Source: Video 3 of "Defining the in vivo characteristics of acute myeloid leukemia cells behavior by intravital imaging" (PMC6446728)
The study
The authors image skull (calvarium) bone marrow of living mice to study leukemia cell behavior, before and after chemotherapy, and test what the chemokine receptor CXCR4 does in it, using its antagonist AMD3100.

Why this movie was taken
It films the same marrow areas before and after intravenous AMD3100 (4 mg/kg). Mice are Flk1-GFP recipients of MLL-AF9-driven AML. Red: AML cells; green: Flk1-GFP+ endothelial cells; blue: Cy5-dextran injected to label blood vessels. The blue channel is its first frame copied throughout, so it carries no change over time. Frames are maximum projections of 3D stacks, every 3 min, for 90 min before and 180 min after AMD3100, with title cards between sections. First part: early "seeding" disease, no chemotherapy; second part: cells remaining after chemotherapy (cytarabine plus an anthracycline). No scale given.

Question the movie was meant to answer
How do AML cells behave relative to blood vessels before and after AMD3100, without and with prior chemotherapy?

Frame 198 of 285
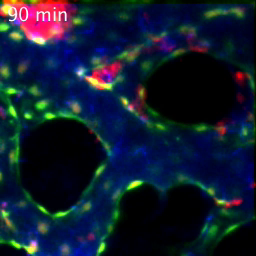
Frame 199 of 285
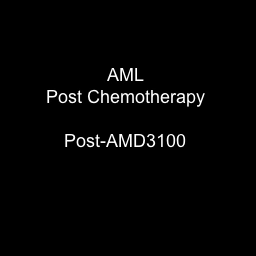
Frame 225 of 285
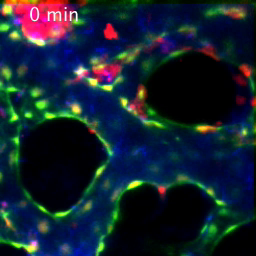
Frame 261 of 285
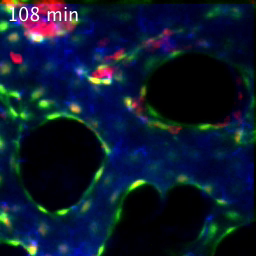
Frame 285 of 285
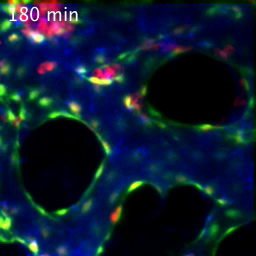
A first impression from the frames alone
An AML cell peels off a vessel wall on a thin tether, then becomes a smooth sphere. Frames and notes: thin AML signal in the wall at 138 min becomes a bulge by 144 min, a tethered cell at 150 min and a very round, bright, free cell at 153 min. Most other AML cells in this field are irregular. Known: a trailing process fits a uropod or retraction fibre at the last point of adhesion, and leukocytes round up when they lose integrin adhesion. Inference: this could be the last step of intravasation. It could also be detachment of a cell already on the luminal side, or rounding before division or death.

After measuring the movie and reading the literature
Leukemia cell briefly rounds while leaving vessel wall
In one event, a leukemia cell pulled away from a bone-marrow vessel wall on a thin tail and looked like a ball in a single 3-minute frame, after which a cell matching it was irregular and moving again, so the ball is probably a passing shape and does not show that the cell had just entered the blood.

Two things cannot be tested in this file: which side of the endothelium the cell was on (a projection, with a copied dextran frame), and the adhesion mechanism. So 'intravasation' is neither shown nor excluded.

The observation is real, as one event. In the post-chemotherapy, post-AMD3100 field, AML signal appears in the upper wall of the left pocket at 138 min, brightens and slides along the wall to 144 min, stretches into a 44 um tadpole with its tail on the wall at 150 min, and is a compact sphere at 153 min. The field is still to a tenth of a pixel and no frames are duplicated. Signal is steady from 147 to 153 min, after a drop of about a third from 144 min.

What surrounds it changes the reading. The sphere lasts one frame: 3 min later the nearest unexplained object, 15-22 um away, is an elongated cell that continues past the perivascular cluster to the oval wall. This link is likely but not certain, because the cell is partly merged with the cluster. Among 12 round objects segmented in this field, 7 of the 8 with a next-frame neighbour were no longer round; 4 of 12 had no neighbour, as cells carried off would. Roundness is therefore usually brief here, but a free sphere is not excluded.

The wall had also just been visited. From 111 to 126 min a cell crossed the vessel face the other way and landed within about 3 px of where signal re-emerged at 138 min. It may be the same cell; 9 min without signal leave that open. No AML signal is seen inside the pocket in the imaged depth. Two candidate crossings occur before the drug, but they are faster and without a tether (0 of 2), so they show only that AML cells cross this face without AMD3100.

The best reading, at about 55%, is a moving AML cell that stretches its rear while letting go of a wall and briefly rounds; intravasation gets about 25%. The tail fits a retraction fibre by shape only.

The source paper calls this video intravasation and shows the field in Figure 2e, with a kymograph elsewhere; no figure viewed describes this event. Uropods held at vessel walls are known in neutrophils, amoeboid AML movement along marrow vessels is known, and two-way crossing is known for healthy cells in AML marrow. What is left is a single example. The unprojected stacks at 126-156 min would decide.

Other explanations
(a) Last step of intravasation, with the sphere then crawling in the lumen or swept away and replaced in view by another cell: about 25%. For: the legend claims intravasation in this movie; the cell leaves a Flk1+ wall over dextran; 4 of 12 round objects vanish. Against: a cell reached that same spot from the vessel face 12 min earlier; no red inside the pocket beyond the wall (maximum 8 of 255), within the imaged depth only.
(b) Detachment of a cell luminal throughout: cannot be separated from the best explanation without z; about half of that 55% could be this.
(c) Projection overlap or mis-linked cells at the tether or sphere: about 12%. Against: steady signal over frames 274-276 and an object within 4 um of each predicted position. For: signal fell by about a third between frames 273 and 274.
(d) Rounding before division or death: about 5%. No second daughter or fragments seen in frames 277-281, conditional on the 276-277 link.
(e) Artefact (drift, duplicates, saturation, bleed-through): under 3%.
Sub-question, is the cell landing at frame 267 the one emerging at 271? About 55-60% same. For: within about 3 px. Against: 9 min without signal, other cells nearby.

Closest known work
PMC6446728 (opened, source): same field; claims intravasation after AMD3100 and unchanged AML motility. No tether or rounding of a single cell.
PMC5766835 (opened at passages): nearest on the crossing question. Same lab, Flk1-GFP/Cy5-dextran AML marrow; healthy cells intravasating and extravasating, transient crawling on splenic endothelium, AML clusters inside vessels. No tether or sphere in the passages read.
PMC7336645 (opened at passages): nearest on movement. C1498 AML moving along marrow vessels by amoeboid protrusion and contraction, reduced after cytarabine. No wall release in the passages read.
PMC10431918 (opened at passages): nearest on the tail. Neutrophil uropod held at the outer vessel wall, then released, in extravasation; opposite direction and different cell.
PMC13694715 (abstract only): uropod de-adhesion from vessel walls.
Left as new: one illustrated example in a chemotherapy-surviving AML cell under AMD3100, with an arrival at the same spot 12 min before.

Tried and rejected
Rounding as a post-drug signature: not supported. Round objects over dextran were 2 of 84 before and 4 of 139 after, and objects per frame over dextran 2.71 before and 2.28 after (uncurated, one field, so this does not contradict the paper's mobilization claim). Pre-drug crossings as the same behaviour: only partly, 0 of 2 tethered and faster. Dextran exclusion: impossible. Automatic tether detector: missed the known case, so not used as a negative. Red inside the pocket: none, within imaged depth. Drift, duplicates, saturation: excluded.

